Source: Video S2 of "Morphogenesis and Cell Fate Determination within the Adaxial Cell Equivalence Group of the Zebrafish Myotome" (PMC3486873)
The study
The authors use live imaging, single-cell labelling and changes in signalling pathways to study how adaxial cells, the slow-muscle precursors lying beside the notochord in zebrafish embryos, take on their fates.

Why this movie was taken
It follows individual adaxial cells at the stage when slow-muscle precursors can migrate. Embryos were injected at the one-cell stage with DNA carrying GFP under the slow-muscle smyhc1 promoter, so only scattered slow-lineage cells are labelled (mosaic); no other treatment is described. Single greyscale fluorescence panel; bright signal is GFP. Dorsal view, anterior (A) towards the bottom left, posterior (P) towards the upper right. NC marks the notochord, arrows the somite boundaries, and * a labelled adaxial cell at the anterior-most position of its somite, at the dorso-ventral mid-point. Other labelled cells lie in more anterior somites. About 15 to 22 somites; 21 frames, stated as every 20 min, 450 min in total (the figures do not match exactly; the main text mentions a 20-hour period). No clock or scale bar.

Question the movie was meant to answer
How do the shape and position of the marked cell, relative to the notochord and somite boundaries, behave over time, and how does it compare with other labelled cells?

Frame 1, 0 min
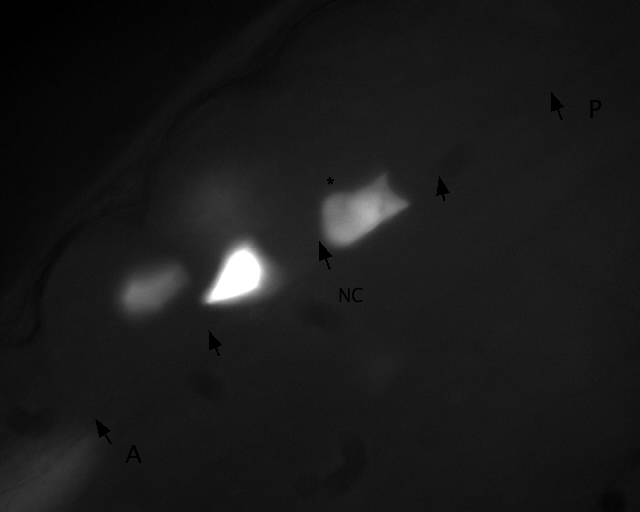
Adaxial cells are the slow-muscle precursors that line each side of the notochord. In earlier work, Hedgehog from the notochord and floor plate commits them to the slow programme, including smyhc1, which encodes a slow myosin heavy chain. They begin roughly cuboidal, then elongate along the body axis until they span their somite. Most migrate laterally through the fast-muscle precursors to form superficial slow fibres, while a few stay medial at the dorso-ventral midpoint as Engrailed-expressing muscle pioneers. Mosaic GFP picks out single cells, so the movie can test whether a cell's starting position in the somite goes with staying or leaving.

The marked cell has already switched on smyhc1 and is partway through elongating. Its broad anterior face abuts the anterior somite boundary, while its posterior end tapers into two points, probably protrusions, that stop short of the next boundary. It still lies close to the notochord. In the next somite forward, the brightest cell, which probably carries more plasmid, is rounded behind with a pointed end toward its anterior boundary. It and a blurred, elongated cell farther forward lie progressively more laterally, as expected if older somites are ahead in migration, though one frame cannot show movement.

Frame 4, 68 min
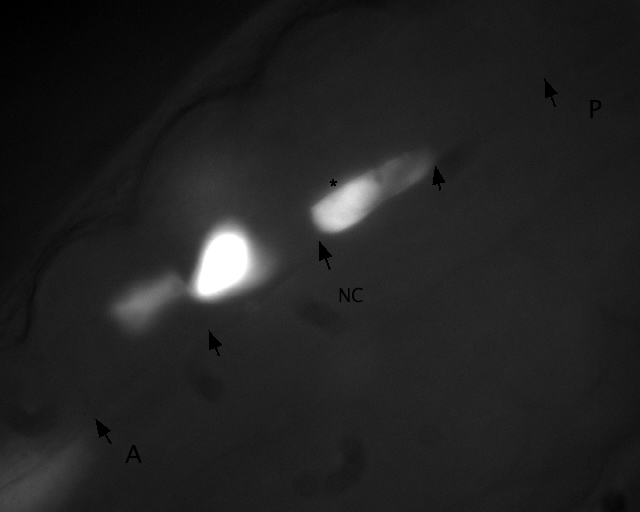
The marked cell completes its elongation: over about an hour it changes from a squat, two-pronged cell into a slim one whose ends reach both somite boundaries. It does this from the back, keeping its anterior face at the anterior boundary. The prong nearer the notochord first lengthens into a thin process while the lateral prong blunts by 45 min. By 68 min a dim sheet, roughly three times as wide as that process, reaches the posterior boundary and fills the space between the two. The process may have widened or the lateral side may have advanced again, so it is not clear that one prong won. The sheet's dimness suggests that most cytoplasm, and probably the nucleus, remain in the anterior body. From 22 min a small GFP-free spot, probably a vacuole, sits at the base of the lateral prong and then where the sheet begins. Actin-driven protrusion with boundary adhesion is a likely mechanism, but neither is labelled here. The cell stays beside the notochord, so elongation has not required lateral migration.

The bright neighbour loses and regains its anterior point without clear net elongation. Even cells in adjacent somites therefore do not change shape in step, and older somites are not simply ahead. Spanning the somite does not yet reveal fate, since migrating slow precursors elongate too.

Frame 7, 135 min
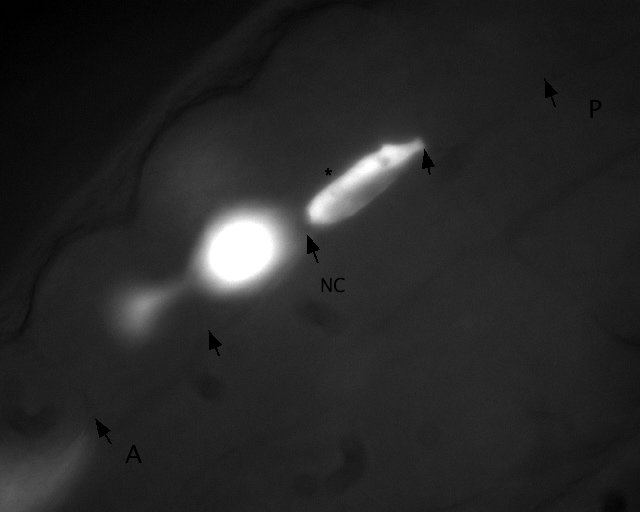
The marked cell stops lengthening and instead evens out its mass along the span it already had, turning from an anterior body with a faint tail into a slender spindle. Its GFP spreads into the posterior part, first along the lateral edge by 90 min and brightly near the posterior tip by 135 min, while the anterior body narrows and a dimmer, sheet-like side remains next to the notochord. The likely cause is cytoplasm filling the attached extension; fast-muscle precursors in zebrafish also elongate by extending a protrusion and then filling it (PMC2543113). The small GFP-free spot supports this, because it travels rearward within the cell, closing from about two fifths of a somite length from the posterior tip at 68 min to about a third at 135 min. In widefield, thickening or tilt could still add to the brightness change. Both ends stay at their boundaries and the cell shows no clear movement away from the notochord.

The bright neighbour loses its anterior point again, rounds up and shifts rearward within its somite, not laterally; saturation and defocus hide its true outline. Farther forward, the fainter cell keeps its body in place while its rear process thins, so it remains polarised as the marked cell becomes more even. None of these changes yet separates a cell that will stay medial from one that will migrate.

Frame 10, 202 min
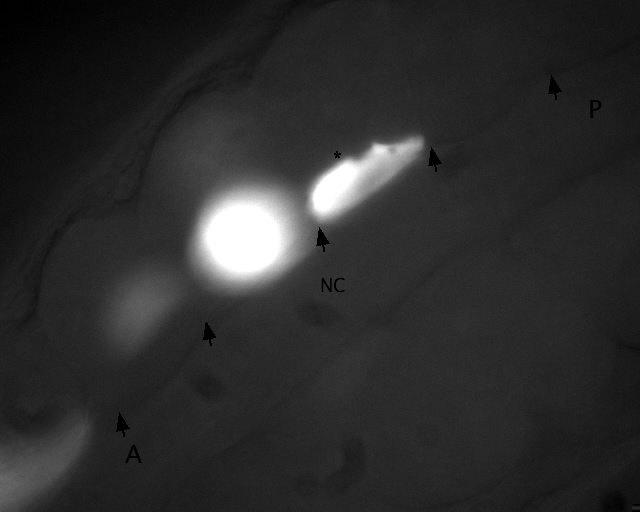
The marked cell stays anchored to both somite boundaries but reshapes between them, so the even spindle seen at 135 min was a passing state rather than a settled form. By 158 min its lateral edge is notched between a bright mid-cell swelling and a pointed spur near the posterior tip. The brightest GFP then builds up toward the anterior boundary, while the dimmer medial sheet already present at 135 min persists. The small GFP-free spot moves the other way, to about a quarter of a somite length from the posterior tip by 180 min, so the contents do not simply flow forward as a whole. Local thickening of the anterior body, perhaps around the nucleus, or rising GFP is more likely, and rotation could contribute. The spur persists and may be a protrusion or contact with a neighbouring cell. The cell makes no clear lateral move beyond slight tissue drift.

Both anterior cells blur while the marked cell stays sharp: the neighbour's saturated glow enlarges and the farther cell loses its distinct rear process. They have probably changed depth relative to it, and added GFP may enlarge the neighbour's glow. This hints at diverging positions, but does not establish lateral migration or real rounding.

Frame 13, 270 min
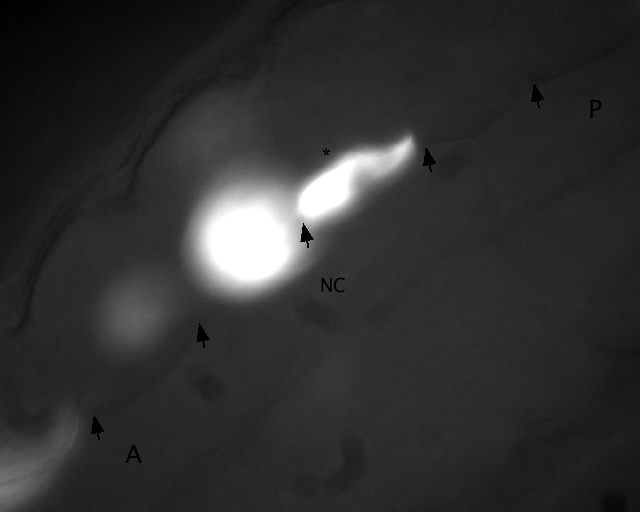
The marked cell reverts to a polarised shape, with most of its mass in an anterior body and a thin tail still reaching the posterior boundary. By 225 min the lateral spur seen at 202 min is gone and the lateral edge is smooth while the cell is still in focus, so the spur was a temporary protrusion or contact. The dim sheet beside the notochord then draws in: an indentation cuts into the posterior medial edge by 248 min, and by 270 min it has left a narrow, wavy tail. Local retraction with cytoplasm gathering forward, probably driven by actomyosin, would explain this, though rotation could also expose a thinner profile. By 270 min the tail's edges soften and its small GFP-free spot can no longer be seen, so defocus now limits fine detail. The cell remodels without leaving its boundaries or moving laterally, which fits retention near the midline but does not prove it.

The bright neighbour's glow widens and shifts slightly rearward, closing the gap to the marked cell, while the farther cell becomes rounder at about the same brightness. Both probably lie out of focus, so these changes are weak evidence for diverging depth and none for lateral migration.

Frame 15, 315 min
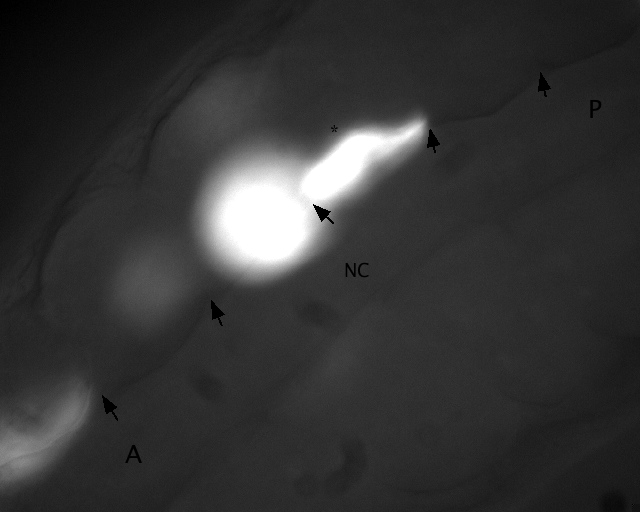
The marked cell appears to push its mass back toward the posterior boundary, but it also blurs and brightens, so true backflow is uncertain. Little changes until 292 min. By 315 min the bright body reaches farther along the somite, the medial indentation looks shallower, and the tail is a straighter, brighter strand along the lateral edge. The tail gains only about a sixth in brightness while the saturated area of the cell grows by about a third, so rising GFP spreading through an anchored cell explains much of this without net transport. The dim fringe on the notochord side is probably blur, because it gains no brightness relative to the body; it neither confirms nor reverses the earlier retraction on that side.

Both ends remain at the somite boundaries. The cell, its neighbours and the boundaries shift together, so this is tissue or embryo movement, not migration. The bright neighbour's glow now overlaps the marked cell's anterior end in projection, which does not show contact, and the farther cell spreads and dims further, consistent with increasing defocus. The marked cell still behaves as a medial, anchored cell.

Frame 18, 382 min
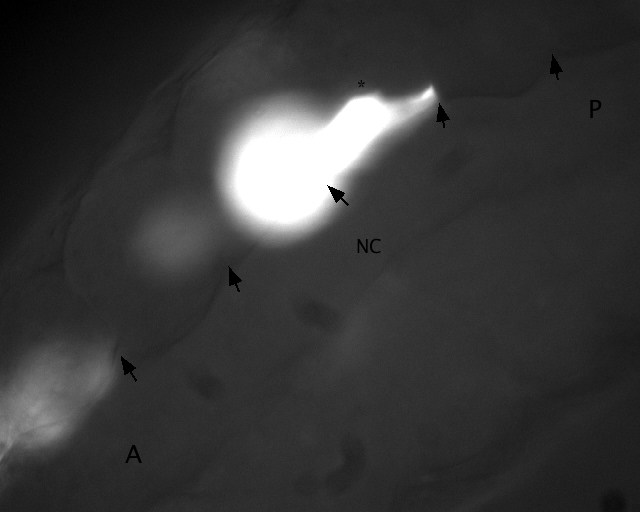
The marked cell's body thickens and brightens while its tail fades, so its mass again looks concentrated toward the front. The tail dims from 338 min, losing about a fifth of its brightness by 382 min, and becomes a faint wedge behind a blunt body shoulder, ending in a small bright tip at the posterior boundary. Cytoplasm has probably drained forward while the tip stays anchored. Edge sharpness improves by 382 min, so blur alone does not explain the fading, though tilt could. The body's lateral edge bows outward, but saturation exaggerates its width and the posterior end has not left the boundary, so this is not clear lateral migration.

The bright neighbour moves rearward in its somite: the centre of its glow passes from about two thirds to about four fifths of the way back and nears the marked cell. From 338 min this approach, with a widening glow, hides the marked cell's anterior end, so that attachment can no longer be checked. The dim farther cell stays blurred. Drift of the whole tissue brings more of the foremost labelled region into view, where streaks suggest elongated fibres, but their depth and position remain unclear.

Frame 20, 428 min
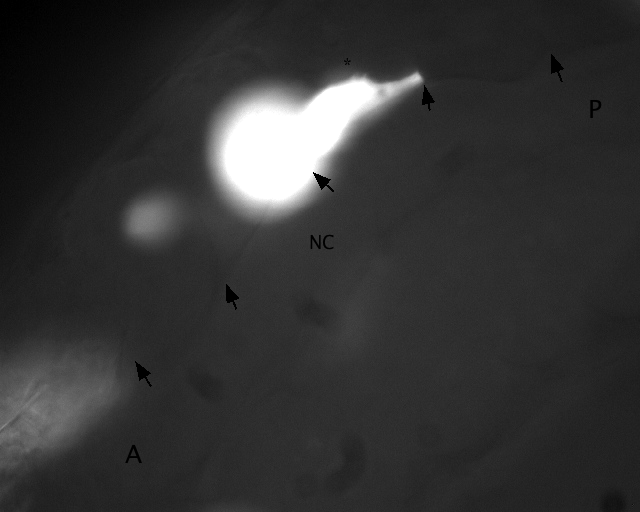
The marked cell keeps its posterior anchor while its trailing end looks different yet again, partly because it comes back into focus. At 405 min the tail is a soft wedge behind a blunt body. By 428 min it is a narrower, sharper strand, and the small GFP-free spot followed from 22 to about 248 min can be seen again near its base. It is probably the same vacuole or vesicle, and it now lies farther from the posterior tip than at 202 min, which fits contents having moved forward in between. Tiny bumps on the nearby body edge suggest modest membrane activity. The posterior tip stays at the somite boundary and the body beside the notochord, with apparent displacement largely shared with the tissue, so no lateral departure is seen.

The farther anterior cell sharpens into a compact, brighter body and shifts slightly away from the notochord relative to the marked cell. It may be moving laterally, but surrounding tissue outlines also fade, so a focal change could explain much of this. That reversal means its earlier rounding and dimming were largely optical. The neighbour's glow still hides the marked cell's anterior attachment.

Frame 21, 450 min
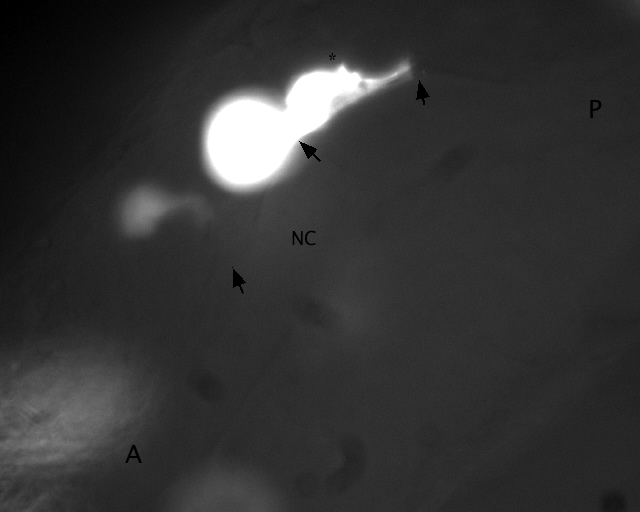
The marked cell ends the movie still spanning its somite beside the notochord, with an active surface and no lateral departure. The bumps on its lateral edge grow into a sharp spike, probably a short actin-based protrusion. Its tail resolves into a bright lateral strand with a dim medial sheet, and its tip still reaches the posterior boundary. The small GFP-free spot stays at the tail base as a round outline. Having travelled with the cell since 22 min, it is more likely a vacuole than a gap between processes.

The neighbour's glow contracts, and a cleft opens on the lateral side between the two cells near the somite boundary, so the marked cell's anterior end probably stayed there while hidden; on the notochord side the signals remain merged. The neighbour stays rounded and far back in its somite. The farther cell again shows a curved rear process, regrown or back in focus, so its compact shape at 428 min was not settled. It gains no further distance from the marked cell, which weakens the suggestion of lateral migration. The marked cell's persistence fits a muscle pioneer, but without an Engrailed readout its fate remains inferred.

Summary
In earlier work, notochord Hedgehog commits adaxial cells to the slow-muscle programme. Most then elongate and migrate laterally, while muscle pioneers stay medial. Here, smyhc1-driven GFP marks scattered slow-lineage cells. At 0 min the marked cell is squat, with its anterior face at the somite boundary and two posterior points short of the next. The prong nearer the notochord lengthens and the lateral one blunts by 45 min; by 68 min a broad, dim sheet reaches the posterior boundary. The sheet then fills along its lateral side, giving an even spindle at 135 min with a dim medial side. The cell later remodels between its boundaries: a spur comes and goes (by 225 min), the medial edge indents (248 min), and a thick body with a thin tail forms by 270 min and again, after a blurred, brighter phase, by 382 min. A small GFP-free spot, probably a vacuole, moves rearward from 68 to 180 min and lies farther forward at 428 to 450 min. At 450 min the cell bears a sharp lateral spike, with its posterior tip still at the boundary. The neighbour rounds up and shifts rearward without clear elongation, and the farther cell's outline changes largely with focus.

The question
The movie answers this partly. The marked cell elongates early (0 to 68 min), then keeps its span and its place beside the notochord while its shape fluctuates (135, 270, 382 and 450 min). Its posterior attachment is visible throughout. The anterior one is hidden from 338 to 428 min and only probably persists, judging from the lateral cleft at 450 min. Apparent displacement is mostly shared tissue drift, with a slight outward bow of the body late on. The comparison is weaker: the two more anterior cells do not change in step with it, but saturation and defocus obscure them, and neither clearly migrates laterally. The movie supports medial retention for 450 min, but not a muscle-pioneer fate or a contrast with a proven migrating cell.

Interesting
First, the marked cell goes from two posterior prongs to one broad extension and then fills it (0 to 135 min). Fast-muscle precursors also extend protrusions and then fill them before anchoring at the boundary (PMC2543113), so slow precursors may share this mechanism. The sequence is clear, but whether one prong wins or both merge is not, and this is one cell. Imaging membrane and actin reporters in many cells, and ablating one prong, would test it.

Second, the GFP-free spot moves rearward as the extension fills (68 to 180 min) and is farther forward at 428 to 450 min. It gives evidence of internal transport that does not rely on brightness, and could reflect actomyosin contraction in a cell anchored at its ends. Confidence is moderate for these two displacements but low for backflow at 315 min, when the cell was blurred and the spot was not visible. Confocal volumes with a nuclear marker, plus myosin inhibition, would test this.

Third, the bright neighbour never clearly spans its somite, and the centre of its glow moves rearward from just over a third of the somite at 0 min to about four fifths by 382 min. It may be delayed, have lost its anterior attachment, or be stressed by high expression. Confidence is moderate for the shift and low for the cause, because saturation hides thin processes. Lower exposure, a membrane marker and later Engrailed staining would show its shape, survival and fate.

